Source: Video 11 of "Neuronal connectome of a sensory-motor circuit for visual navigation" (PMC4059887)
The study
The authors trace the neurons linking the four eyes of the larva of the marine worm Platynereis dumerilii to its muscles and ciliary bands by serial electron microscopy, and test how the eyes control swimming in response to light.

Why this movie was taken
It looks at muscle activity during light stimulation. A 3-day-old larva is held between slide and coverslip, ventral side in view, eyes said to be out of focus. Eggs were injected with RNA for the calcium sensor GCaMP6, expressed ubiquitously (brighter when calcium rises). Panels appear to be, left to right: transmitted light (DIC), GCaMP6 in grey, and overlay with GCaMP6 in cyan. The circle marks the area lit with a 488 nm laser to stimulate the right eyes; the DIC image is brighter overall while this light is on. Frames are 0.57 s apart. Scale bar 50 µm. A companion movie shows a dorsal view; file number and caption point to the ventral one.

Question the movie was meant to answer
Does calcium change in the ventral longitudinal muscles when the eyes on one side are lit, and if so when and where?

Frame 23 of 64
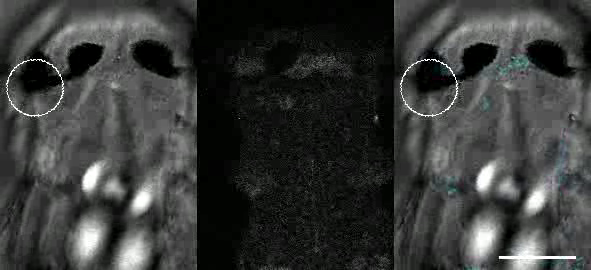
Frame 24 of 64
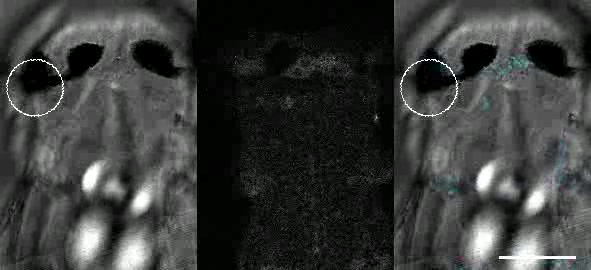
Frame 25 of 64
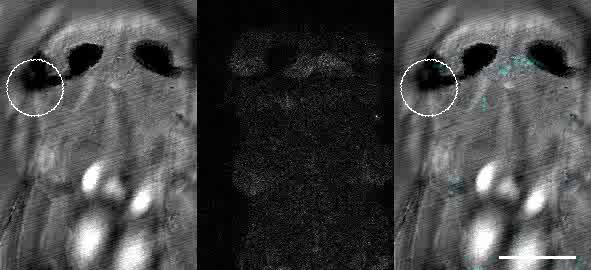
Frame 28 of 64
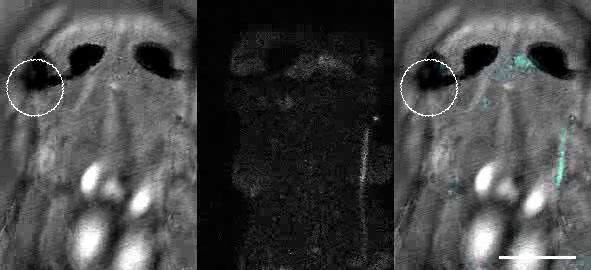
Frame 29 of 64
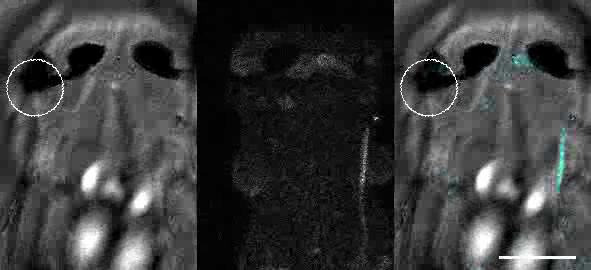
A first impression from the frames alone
One rounded head profile on the left slowly gains GCaMP6 signal and stays bright through several light pulses. In the first frames the central head patch is about even on both sides, its left half slightly dimmer. After the first pulse the left half becomes the brighter one (overlay frames 20-24). It then forms a compact rounded spot (frames 28-35), at times with a darker centre like a cell with an unfilled nucleus, and stays the brightest part to about frame 60 before evening out at frames 62-64. It shows no step at any pulse and keeps rising in darkness, so it is not a simple visual response. A slow integrating or modulatory cell is possible. If the motor axons cross, as reported from tracing, the motor neurons driving the left muscle should have their cell bodies on the right, so this cell fits poorly as their source. A focus change is the main alternative, though a pure focus change should not favour one rounded profile.

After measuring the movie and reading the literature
One worm head cell brightens; cause unresolved
In one worm larva whose right eyes were lit three times, one cell low in the left side of the head roughly doubled its calcium-sensor brightness while its mirror partner rose far less, but nearby tissue also shifted, and the brightening could not be tied to the light.

What cannot be tested comes first. There is no unstimulated larva, no calcium-insensitive marker and no focus series, and the only other calcium movie shows the dorsal plane. Whether this brightening is calcium, and whether light causes it, cannot be settled from one larva and three pulses.

What is seen: averaging frames resolves the central patch into two cells per side, each with a dark nucleus. One of these four, the left medial cell, starts equal to its mirror partner (ratio 0.99), dips, and reaches 1.38 in frames 28-36 and 1.62 in frames 56-60. No other initially bright region gains as much. The left muscle meanwhile rises at 3 of 3 pulses, as the paper reports, so the recording can show a light-linked response.

Two parts of the description change. The rise is not steady: in frames 29-44 both cells climb equally, and the left-specific gain comes in two episodes. A test against random onsets finds no link to the pulses (p 0.35-0.42; first-pulse gain -0.10 at lag 5). This agrees with the first reader that it is no simple visual response, but equally gives no support to an integrating cell.

The tissue also changed shape. The left dark structure moved at the first contraction and did not fully return; signal appeared inside it; and the cell's nucleus lost contrast while the cell was still dim. The left cell's spatial pattern matches its start only at r 0.63, against 0.93 for the right cell, and the largest gain sits at its edge. The claim that focus should not favour one profile is therefore unsafe: a one-sided contraction can displace one side.

Movement may still not be everything. After that shift the cell's centre stays within about 1 px and its pattern mainly scales, 2.27-fold against 1.64-fold on the right. I give 0.5 to a substantial cell-specific calcium rise on top of movement and 0.4 to movement alone.

The cell's identity is inferred only. The dark structures fit the large ventral gland cells, beside which the source figures place motor neurons; those axons cross, so a left motor neuron would be an unlikely driver of the left muscle. Ciliary-band cells remain possible.

The source text and the seven figures opened do not report it; Figs 6 and 7 show eye illumination as bending. The nearest paper opened, PMC5531833, shows single ventral motor neurons active in or out of step with the ciliary band without eye light. What is left as new is small: a one-sided slow brightening in one cell.

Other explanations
1. Movement alone, bringing a brighter cell or part of a cell into the section (0.4). For: left-only shift, changed pattern, filled nucleus, gain at the edge. Against: later change is mainly scaling at a fixed centroid.
2. Left-specific calcium rise without an important movement part (about 0.1, within the 0.5). Against: nucleus contrast lost and pattern changed before the brightening.
3. Neuron integrating right-eye light (about 0.05, within the 0.5). For: the two left-specific increases follow or overlap pulses 1-3. Against: no pulse locking (p 0.35-0.42), contraction at the same time, n=3.
4. Local damage or photostress from 488 nm light (0.05). For: slow, does not reset. Against: the lit circle is on the other side; nothing specific to it was found.
5. Display scaling or video compression (0.05). Compression changes after frame 6; against it, the trunk is flat and the right cell keeps its pattern.
6. Activity shared by head cells. Explains the common rise in frames 29-44 and the joint dips of the lateral patches (frame-difference correlation 0.76), not the left excess.

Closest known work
Nearest: PMC5531833 (passages read). GCaMP6s shows three ventral motor neurons active in step or out of step with the ciliary band, without an eye stimulus. Same: activity of single ventral head cells with this sensor. Differs: activity imaging mostly in younger larvae, rhythmic, no eye light. Left as new: only a one-sided slow brightening during eye stimulation, in 1 cell of 1 larva, with cause unproven.
PMC6019069 (passages read): calcium imaging of ciliary photoreceptors under local 405 or 488 nm light, with a delayed depolarization. Different cell and place.
PMC12387772 (passages read): five large head gland cells; ventral motor neurons cross the midline. Anatomy.
PMC6294549 (passages read): mechanosensory cells near the gland cells respond to vibration. Different stimulus.
PMC11412693 (passages read): pressure responses; not close. PMC4477197 (searched within, no match). PMC6223215 (not opened): chemosensory head imaging.

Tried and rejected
Whole-frame drift: at most 0.1 px. Saturation: none in the region. Global gain: trunk flat. Ratio against dark-structure edge position in dark frames: r from -0.56 to 0.56, so displacement does not track brightness frame by frame, though three edges reach |r| above 0.5. In-plane shift of the cell: best shift raises left r only from 0.63 to 0.71, so simple sideways movement does not explain the change. Pulse locking: p 0.35-0.42, not supported. DIC sharpness: unusable, because compression changes after frame 6. Video 12: plane lacks the cells. Light effect in the lateral patches: they dim before DIC brightens at frames 7, 23 and 45 and again at 63 without light, so none is claimed.

